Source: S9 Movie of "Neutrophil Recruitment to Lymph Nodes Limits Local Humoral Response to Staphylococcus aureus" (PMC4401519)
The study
The authors inject inactivated or live S. aureus near the mouse inguinal lymph node, image neutrophils and B cells in the living animal and in culture, and test whether neutrophils affect antibody production.

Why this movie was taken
It is a culture experiment to look at the cells more closely. Bone marrow-derived neutrophils from Lifeact-GFP mice (green, reports filamentous actin) are co-cultured with B cells (blue; anti-MHCII stain according to the related figure) on a surface coated with ICAM-1, VCAM-1 and KC. The related figure says the B cells also carry Lifeact-GFP. Opsonized, heat-killed S. aureus bioparticles (red) were added. Live confocal imaging, one image about every 9 s; clock printed as h:min:s, 0:00:00 in the first frame and 0:29:23 in the last. The file may join more than one recording. Scale bar 10 µm. White arrows, where present, were added by the authors.

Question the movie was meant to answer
Does F-actin in neutrophils change when they meet bacterial particles or B cells, and if so where and when?

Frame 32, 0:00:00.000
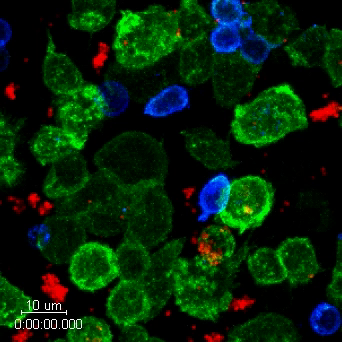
Neutrophils are crawling phagocytes whose speed and appetite depend on rapid actin assembly. Here they share an adhesive surface with B cells: ICAM-1 and VCAM-1 engage integrins, and the chemokine KC (CXCL1) activates neutrophils through CXCR2. Opsonized S. aureus particles should engage Fc or complement receptors, which in other work trigger an actin cup that closes around the target and then disassembles. Lifeact-GFP lets the movie test whether such remodelling happens locally at particles or B-cell contacts.

At time zero the neutrophils are already adherent and at mixed stages. Some are rounded with an even cortical F-actin ring; others are spread or polarized, with F-actin concentrated in edge ruffles. Dim, flat cells may express less reporter or lie partly out of the focal plane.

Uptake has evidently begun: one small cell is packed with particles and its bright neighbour holds a few, while many bacterial clumps remain free. The B cells are smaller, with MHCII outlining their surface. One, bearing a tail-like projection, presses against that bright neighbour. Lifeact and MHCII overlap at this contact. The B cell may carry Lifeact too, but its far side shows only about a fifth of the contact signal, so most of this actin is probably the neutrophil's cortex. One frame cannot show whether it was recruited there.

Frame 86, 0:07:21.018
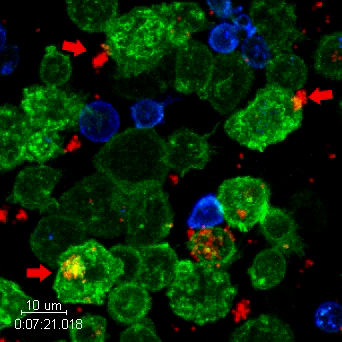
Neutrophils are now engulfing bacterial clumps, and F-actin builds up where they do so. The clearest case is the rounded neutrophil at lower left. Its edge meets a clump by about 0:54, pushes a small F-actin-rich lobe against it by 1:30, overlaps it by 1:48, and has enclosed the whole clump within the cell outline by 2:42. Lifeact over the cargo is then about twice the level in the rest of the cell. The rounded cell spreads and ruffles, probably as opsonin receptors drive local Arp2/3-dependent actin assembly.

Lifeact still overlaps this cargo at 7:21 but has already fallen to about one and a half times the rest of the cell. A single phagocytic cup usually sheds its actin within minutes, so the slow decline may mean that the many particles are enclosed in succession, or that actin persists or re-forms around phagosomes; signal from overlying actin could also contribute.

Uptake is slower at the other two marked cells. Each holds a clump at its margin for minutes, with brief, modest F-actin overlap on the contacting part only and the rest still outside.

B cells stay attached to two neutrophils. At the central pair, Lifeact at the contact roughly halves between 1:30 and 3:09 and then only fluctuates, without a sustained build-up like that at the lower-left clump.

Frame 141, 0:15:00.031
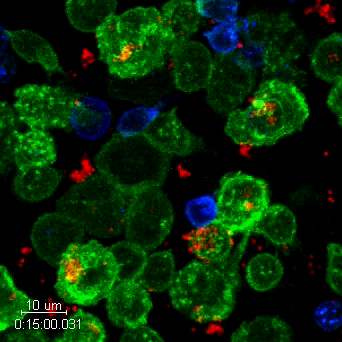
The two slower neutrophils now complete their uptake, and each shows a local rise in F-actin that later fades. In the upper-left cell, F-actin brightens at the particle contact by 8:33, and a short protrusion surrounds the clump by about 11:06. The cargo then moves inward, with less Lifeact overlap by 13:57. This sequence fits a phagocytic cup that assembles, closes and partly disassembles.

The right-hand cell behaves differently. Its brightest F-actin patches first form beside the clump, probably as ruffles. Lifeact overlaps the cargo most strongly at 12:27, when the clump already appears inside, then shrinks to one part as the particles spread apart. Actin may be re-forming around new phagosomes, or a cup may be closing above or below the focal plane.

In the lower-left cell, overlap dips and recovers without vanishing, so actin there is probably turning over around retained cargo.

Lifeact also brightens near the attached B cell at 13:57, but that contact has dimmed by 15:00, although the B cell stays bound.

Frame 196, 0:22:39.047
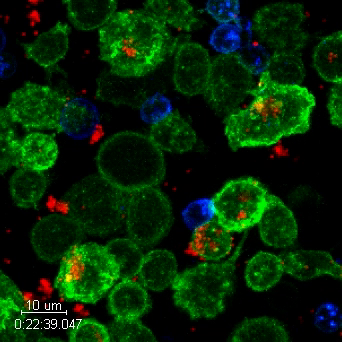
The neutrophils have moved from engulfing to holding cargo, and they differ in how far F-actin has left it. In the upper-left cell, Lifeact overlap is largely lost by about 17:30 and stays slightly below the level in the rest of the cell, although the particles remain inside and ruffles persist elsewhere. This supports actin shedding from closed phagosomes rather than a cell-wide loss of F-actin. In macrophage-like HL60 cells, F-actin likewise disappears from phagosomes just after internalization [PMC7744523].

The right-hand cell loses its brightest patch beside the cargo. Lifeact over the cargo now averages no more than in the rest of the cell, with a small overlapping patch on one side. Its F-actin outlines a broad, angular edge, and by 21:36 it has sent a pointed projection to the edge of a B cell. A particle overlaps Lifeact on the projection at 22:39, so either could be the target.

The lower-left cell keeps overlap throughout, roughly 10–25% above the rest of the cell, increasingly toward the cargo's outer side. Free clumps gather nearby, but no new large uptake is visible.

The central B cell remains attached to its neutrophil. Lifeact at that contact about doubles between 15:00 and 22:39, probably mostly in the neutrophil because the B cell's far side stays dim. Earlier swings there suggest another fluctuation.

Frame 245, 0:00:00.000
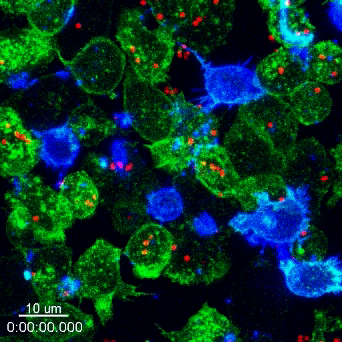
A separate recording of other cells begins here, labelled for cell-cell interactions, so differences from the last field are not changes over time. In the first recording, through 25:03, the lower-left and right-hand neutrophils still keep F-actin over part of their cargo. Lifeact at the central B-cell contact falls by about half again while the cells stay attached, supporting fluctuation.

In the new field, many neutrophils already hold one or a few particles, some with F-actin overlap. Some MHCII-positive cells are rounded, but two kinds are larger and more spread. One extends thin filopodia and presses against a neutrophil; another, broadly ruffled, folds around a neutrophil's edge with a particle at the contact. MHCII alone cannot exclude another antigen-presenting cell among these. Lifeact overlaps MHCII on their edges even away from neutrophils, whereas other equally MHCII-bright bodies have almost no Lifeact. The overlap is therefore not stain bleed-through: these cells probably carry the reporter, and signal at their contacts could be their own actin.

Small MHCII patches also lie on neutrophils. They could be transferred membrane, B-cell protrusions or debris; one frame cannot tell.

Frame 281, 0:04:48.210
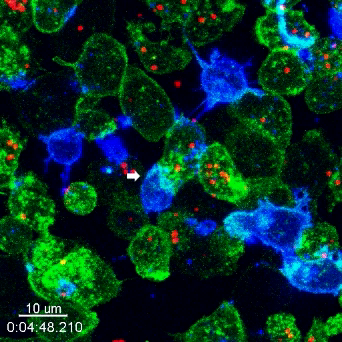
The central neutrophil reaches over the marked B cell, withdraws and re-engages, and Lifeact rises at each contact. The two are separate at 0:00. By 0:25 the neutrophil has spread onto the rounded B cell with broad Lifeact-MHCII overlap, which shrinks to a tip by 0:42 and is lost by about 1:50. From about 3:31 the B cell's own Lifeact flickers at the pole facing the neutrophil, before they touch again. At 4:31 an F-actin-rich lobe of the neutrophil lands on that pole, and at 4:48 the B cell is elongated and pressed against it. Signal on that face is about three times that on the B cell's far side. The bright zone also extends beyond the MHCII outline into the neutrophil, so much of this F-actin is probably the neutrophil's own. Crawling, integrin adhesion or its particles could drive it, overlapping membranes could contribute, and its persistence is untested.

Contact alone does not guarantee such enrichment. Another B cell keeps a thin process, with a particle at its tip, on a small round neutrophil throughout. F-actin near that contact brightens only briefly, around 1:50, before the neutrophil shrinks and dims. Elsewhere, a particle-loaded neutrophil's bright edge patch moves to its side and back, probably ordinary ruffling.

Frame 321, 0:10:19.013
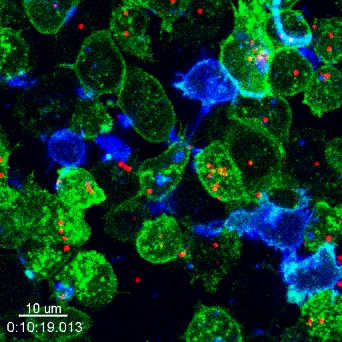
F-actin rises at B-cell contacts come and go within minutes. At the first marked pair, Lifeact-MHCII overlap is broad again at 6:13–6:30. By 7:03 the central neutrophil's F-actin is massed beside the B cell, and the overlap is gone by 7:29 as the neutrophil withdraws. The neutrophil covers the B cell again at 8:54–9:11, and by 10:19 it has drawn out, bearing bright MHCII patches. It held such patches before this contact, so they need not come from it; they could be transferred membrane or B-cell parts above or below it. A second, loaded neutrophil presses its F-actin-rich tip against the same B cell from the other side between 8:20 and 10:02.

The small round neutrophil, which had dimmed, now builds a broad F-actin cap toward its B cell. The cap appears by 5:39, spans that face at 6:30 and has shrunk to a small patch by 8:20, then brightens there again by 10:19. Much of the bright zone lies in the neutrophil body, so at least part of this actin is probably the neutrophil's own. The particle at the contact could be the trigger instead of the B cell.

A particle-loaded neutrophil also crawls in and presses against the spiny B cell. Overlap lines their interface from 8:20 to 10:19, probably an adhesive contact, although both cortices may contribute.

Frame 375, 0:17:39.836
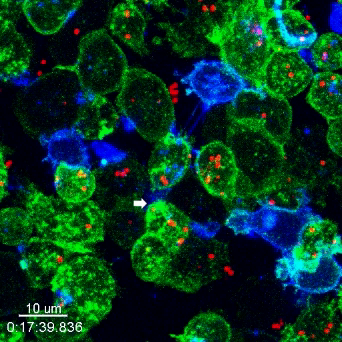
Neutrophils redirect F-actin toward B-cell contacts in brief bursts, usually shorter than the contact itself. The small, particle-loaded neutrophil below the rounded B cell, which also brightened at 6:30, shows this best. At 11:18–11:52 its strongest F-actin is on the side away from the B cell. By 12:26 it appears on the facing side, and by 12:43–13:00 a bright band and protrusion lie along the contact, but by 15:07 the cell has a more even cortex, although the two still touch. The bright zone extends into the neutrophil body, so much of this actin is probably its own, perhaps assembled by integrin or ruffling signals. Internal particles could also contribute.

The spiny B cell's interface with the large neutrophil thins, flares once more at 16:14 and is narrow at 17:39, but the cells still meet along one side. The B cell pushes out its own Lifeact-positive ruffles around 15:07–16:14, so both partners remodel.

At 17:39, another loaded neutrophil lies against the two lower B cells, with intense, curved Lifeact-MHCII overlap. Near the centre, the first marked B cell is partly covered by the central neutrophil on one side, and the lower neutrophil's F-actin-bright tip meets it from the other. Whether these newer enrichments last is untested.

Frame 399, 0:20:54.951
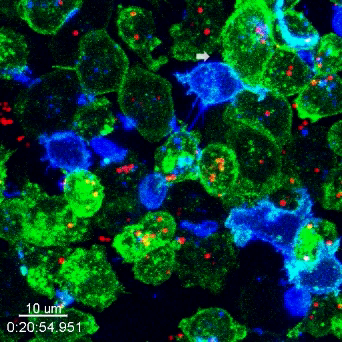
Neutrophil F-actin bursts keep shifting between B-cell contacts and other parts of the cell. The lower neutrophil's enrichment at the first marked B cell did not last: its tip dims by 18:13 although the cells stay close. It reaches this B cell again at 20:20 with Lifeact along the extension, but by 20:54 has pulled away, its strongest F-actin now on the opposite side, among its internal particles. That suggests retraction and perhaps actin around phagosomes. On the other side of that B cell, the central neutrophil also gathers F-actin in its interior, next to its MHCII patches.

Below the rounded B cell, the loaded neutrophil builds intense F-actin from 19:13, first on its far side, and elongates that way by 20:20. It then rounds up, barely touching the B cell. This looks like motility-linked actin assembly rather than a contact response.

The loaded neutrophil between two B cells dims, then brightens again by 20:54, largely within its own body. At the spiny B cell, marked again, the large neutrophil has traded ruffles for a smoother cortex, without clear enrichment confined to the contact.

MHCII brightens abruptly in all the cells that carry it between 19:47 and 20:04, which points to a setting or focus change, so stronger overlap afterwards does not by itself show recruitment.

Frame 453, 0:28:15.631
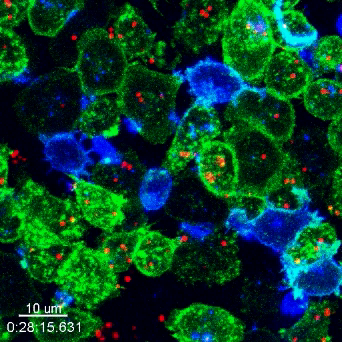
Neutrophils keep F-actin mobile while holding their B-cell partners, so contact and enrichment are again uncoupled. The central neutrophil turns its internal F-actin into a front that advances along the spiny B cell's thin processes by 21:45 and reaches its body by 22:02, while its rear still touches the oval, first marked B cell. Lifeact-MHCII overlap at the spiny contact is already broad at 22:11, peaks again around 23:52–24:43 and by 26:17 has fallen to about half, although the contact persists at 28:15. Integrin adhesion probably holds them. The front was F-actin-rich on arrival, but the spiny cell carries Lifeact too, so either could supply the later signal.

Below the rounded B cell, the loaded neutrophil keeps a thin tip attached while its strongest F-actin gathers at the opposite end by 25:34–26:50. It is probably a protruding front pulling against an adherent rear. Between the two lower B cells, the neutrophil loses its intense F-actin patch by 22:45, then rebuilds it around 24:10 and 26:34, although both contacts persist throughout. Its bursts therefore recur without a new contact.

The lower neutrophil and another neutrophil also develop a bright F-actin ridge and spikes where they meet, so such enrichment is not specific to B cells.

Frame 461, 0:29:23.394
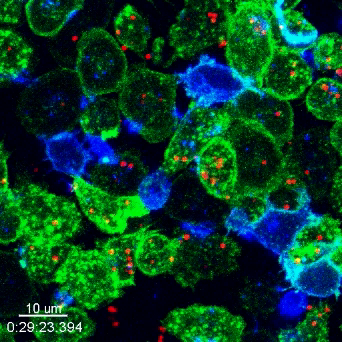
The loaded neutrophil below the rounded B cell now drives its actin-rich front into a second B cell, the smooth oval one that the central neutrophil's rear also adjoins, while its thin rear tip stays attached to the first. F-actin lines its advancing edge at 28:32, fills a broad protrusion by 28:49 and is intense at 29:06, when it reaches the oval B cell. By 29:23 one arm still presses against that cell, and F-actin has thinned in the rest of the body. This strengthens the reading of a protruding front and an adherent rear. Since the F-actin rose before contact, touch did not start it, though chemokine or earlier adhesion signals could have; touch may still hold the arm in place.

Between the two lower B cells, the neutrophil builds its bright F-actin band yet again, by 29:06, partly in its interior near particles. Actin there could be cortical ruffling or activity around phagosomes.

The central neutrophil broadens and keeps its spiny partner, with Lifeact-MHCII overlap there low and little changed since 26:17. The recording ends with contacts outlasting most F-actin bursts.

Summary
Neutrophils on integrin ligands and KC use rapidly turning-over F-actin to crawl, ruffle and engulf opsonized bacteria. In the first recording, three neutrophils took up clumps at different rates. In the lower-left cell, F-actin overlapped the clump by 1:48 and enclosed it by 2:42, at about twice the Lifeact level of the rest of the cell. The upper-left cell brightened at its particle by 8:33, surrounded it by about 11:06 and had largely lost that overlap by 17:30, as expected of a phagocytic cup that closes and sheds actin. The right-hand cell's overlap peaked at 12:27, after the clump appeared inside, and by about 15:15 averaged no more than the rest of the cell. The lower-left cell's overlap fell, rose again near 12:00 and stayed slightly raised to at least 22:39.

In the second recording, of other cells on a restarted clock, loaded neutrophils touched, held and left B cells. F-actin rose at some contacts (4:31, 6:30, 12:43, 24:43) and usually faded while the cells still touched. Late on, one neutrophil pushed an actin-rich front into a second B cell (29:06–29:23) with its rear tip still on the first.

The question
The movie answers partly. For bacteria, the answer is fairly clear in three neutrophils: F-actin over the particles rises to about twice the cell average during or soon after uptake and later declines to different degrees (1:48–7:21, 8:33–17:30 and 11:51–15:15, first recording). For B cells, F-actin sometimes concentrates at the contact, notably at 4:31 and 12:43 in the second recording, where much of it lies in the neutrophil, but the bursts are brief and inconsistent. Similar bursts occur away from B cells, before contact (28:32–28:49) and between neutrophils, so the movie does not show that B-cell contact triggers them. The B cells' own Lifeact is weak in the first recording, but the spiny and ruffled MHCII-positive cells of the second clearly carry some, and many neutrophils hold particles, so the source and cause of many contact signals remain uncertain. A field-wide MHCII brightening at about 20:00 in the second recording also means that later overlap cannot be compared directly with earlier overlap.

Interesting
1. MHCII patches lie on or within several neutrophils, in the second recording from its first frame onward (for example 10:19 and 20:54). Neutrophils might take up B-cell membrane: in human cells, HLA class II is exchanged between neutrophils and other leukocytes after contact [PMC4892539]. Overlying B-cell parts, debris or stain uptake are also possible, and no transfer is seen happening. Confidence is low. Test with z-stacks, a B-cell-only membrane reporter and neutrophils cultured alone.

2. MHCII shifts from mainly a surface outline to separate bright spots in some B cells, such as the isolated lower-right cell, between 0:00 and about 12 min of the first recording, and the spots persist at 22:39. The antibody may cluster MHCII and drive its internalization. The change is visible, but its cause is uncertain because the focal plane could have shifted. Test with Fab fragments, a surface-quenching assay and z-stacks.

3. Two neutrophils bridge two MHCII-positive cells: the central one from 22:02, and the one below the rounded B cell at 29:06–29:23. A persistent rear adhesion could let a neutrophil contact several B cells in succession, or simply reflect slow rear release. The bridging is clear, its function speculative. Test by blocking LFA-1 or Mac-1 and measuring bridging, and by expressing a distinct actin reporter in each cell type.

